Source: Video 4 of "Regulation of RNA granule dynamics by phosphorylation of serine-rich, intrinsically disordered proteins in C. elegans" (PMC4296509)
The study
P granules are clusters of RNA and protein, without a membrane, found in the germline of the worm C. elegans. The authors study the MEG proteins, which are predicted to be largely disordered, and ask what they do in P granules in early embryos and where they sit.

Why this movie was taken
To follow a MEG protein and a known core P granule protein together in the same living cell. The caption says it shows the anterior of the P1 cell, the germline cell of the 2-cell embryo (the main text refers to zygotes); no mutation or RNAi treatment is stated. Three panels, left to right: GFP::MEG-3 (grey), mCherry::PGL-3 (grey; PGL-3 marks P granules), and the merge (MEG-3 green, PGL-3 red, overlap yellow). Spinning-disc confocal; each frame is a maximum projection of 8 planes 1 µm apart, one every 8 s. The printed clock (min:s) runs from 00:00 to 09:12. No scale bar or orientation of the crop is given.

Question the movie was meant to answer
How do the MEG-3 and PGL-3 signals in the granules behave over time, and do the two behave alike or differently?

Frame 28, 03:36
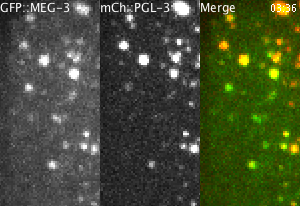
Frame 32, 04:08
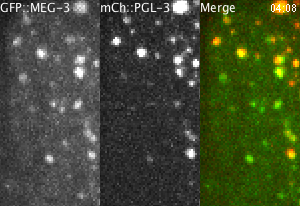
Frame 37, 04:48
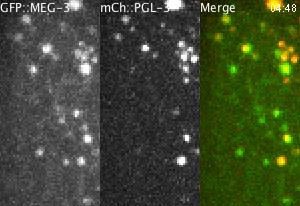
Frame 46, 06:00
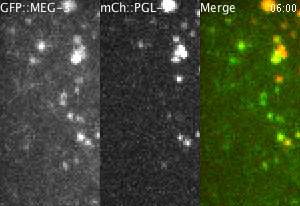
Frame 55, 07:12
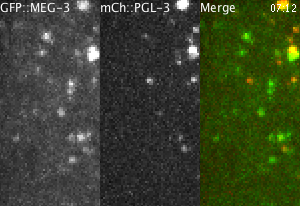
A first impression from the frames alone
PGL-3-poor MEG-3 foci mark out a curved, two-armed contour. Seen: at 05:12-05:28 MEG-3 beads descend to the lower compact body. A fainter MEG-3 line runs down the other side, so the two meet at an apex like an inverted V, with a faint arc on the flank side at 05:12. PGL-3 is nearly absent from it. Inference: MEG-3 assemblies may collect on a shared, unlabelled surface or track, such as a nuclear envelope, ER sheet, aster or actin bundle, once PGL-3 has gone. The background does not describe such a pattern for MEG-3. Projection through 8 planes could align unrelated foci by chance.

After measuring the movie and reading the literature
No proven shared track behind leftover MEG-3 dots
In one movie of one worm embryo, dots that keep the MEG-3 protein after losing most PGL-3 briefly form a bent row, but rows this long were no commoner than chance in any of 16 frames tested, and the faint outer parts of the shape are no stronger than noise.

When P granules come apart in the anterior of P1, PGL-3 leaves before MEG-3. The first reader saw the leftover MEG-3 dots trace a bent, two-armed contour at about 05:12-06:48 and proposed a hidden surface or track. The test that would settle this, bead depth with tubulin, ER, actin or envelope markers, cannot be run here. This is one event in one embryo.

The dots are real. A row of separate beads runs down to the lower compact body, and in frames 41-42 two beads bend away from its top. The left arm as a whole is unusual for MEG-3: the best placement of the same shape matches it in 1 of 43 other GFP frames, but also in 3 of 43 PGL-3 frames. Its faint outer part is equalled in 43 of 43 GFP frames and the flank arc in 38 of 43. Both do stand out at their own positions, where they were picked by eye, and very faint lines could be missed.

The dots are poor in PGL-3, not free of it: small MEG-3 spots in the lower field drop from 167 to 26 in mCherry by frames 39-45 while GFP falls much less, yet several beads in the row retain PGL-3.

The shared-structure reading is not supported. MEG-3 spot chains are longer than chance in 0 of 16 frames, with a measure that finds planted rows of six or seven beads but not four. The left arm lasts 16-24 s and the row breaks up by frames 53-55. PGL-3-positive granules also form a row at frame 4. Co-motion is inconclusive: not significant, but leaning towards shared motion (p 0.14). A bead tail at frame 70 exceeds all 46 other GFP frames, though not 2 of 46 PGL-3 frames. Video 5, a zygote's posterior, has no excess in 0 of 7 time points but is not a fair repeat.

Chance alignment of independent remnants in the projection is the simplest account, about 70%. Brief association with a track remains possible for short rows (about 18%), as does a moving granule caught in successive planes.

The paper already reports that MEG-3 outlasts PGL-3, citing this movie. Later work finds MEG-3 assembles without PGL and forms a stable, gel-like phase. Only the brief bent row is left as new, and it is not shown to exceed chance.

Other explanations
1. Transient association with an unlabelled track or surface such as microtubules, ER or cortex (about 18%). For: the left arm is rare among GFP frames (1 of 43); a bead tail at frame 70 scores above all 46 other GFP and 46 inverted frames, though 2 of 46 mCherry frames equal it, and a fixed-position tail is seen at frames 67-68. Against: no excess of chains (0 of 16 frames), no lasting contour, no marker. Co-motion is inconclusive.
2. Smear of one moving granule across planes of a stack (about 7%). For: planes are exposed one after another, 100 ms per colour, so a stack takes at least 1.6 s; a compact spot near 36,145 in frame 39 dims in frame 40, where the arc appears. Against: the main row is separate bright beads over many frames.
3. MEG-3 strings drawn out of dissolving granules (about 5%). For: ribbon-like MEG-3 domains within granules. Against: those lie within a single granule; not seen as strings here.
Nuclear envelope as the surface, a form of rival 1: no steady shadow; the paper found no MEG-3 on perinuclear P granules of adult gonads, a different stage.

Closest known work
PMC4296509 (source; opened, keyword passages and figures): nearest. Same PGL-poor MEG-3 remnants during disassembly, from this very movie; it does not describe a contour.
PMC5262379 (opened, passages): MEG-3 does not need PGL-1 or PGL-3 to assemble granules; no alignment in those passages.
PMC7007223 (opened, passages): MEG phase is gel-like; MEG-3 granules stay when PGL-1 and PGL-3 dissolve on release from embryos; fits the remnants; no tracks.
PMC8238508 (opened, passages): MEG-3 condensates on PGL condensates, binding PGL-3 through HMGL; no linear arrays.
Left as new: only the brief bent row, which is not shown to be more than chance. Searches gave no title or opening describing MEG-3 rows.

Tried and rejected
A straight-ridge scan dominated by bright granules and one with clipped intensities (no consistent excess). Pixel-shuffled noise was dropped as a null because neighbouring pixels are correlated (about 0.56); sign-inverted frames and mCherry were used instead. The smaller scan of checks (18 frames) set the whole left arm above all controls (1.06 inverted, 1.35 mCherry) and did not compare it with other GFP frames; the 43-frame scan of a check does, and finds matches, so it replaces that statement. The earlier reading that beads do not co-move was too strong and is withdrawn. In mCherry, chain length reached p 0.04 in 1 of 25 frames (frame 65), about the chance rate. No physical scale is given. No duplicated frames (differences 12.6-19.4). GFP median falls 90 to 65; the brightest PGL-3 granules stay near saturation, so bleaching is probably not the main cause of PGL-3 loss, but saturation hides its size.

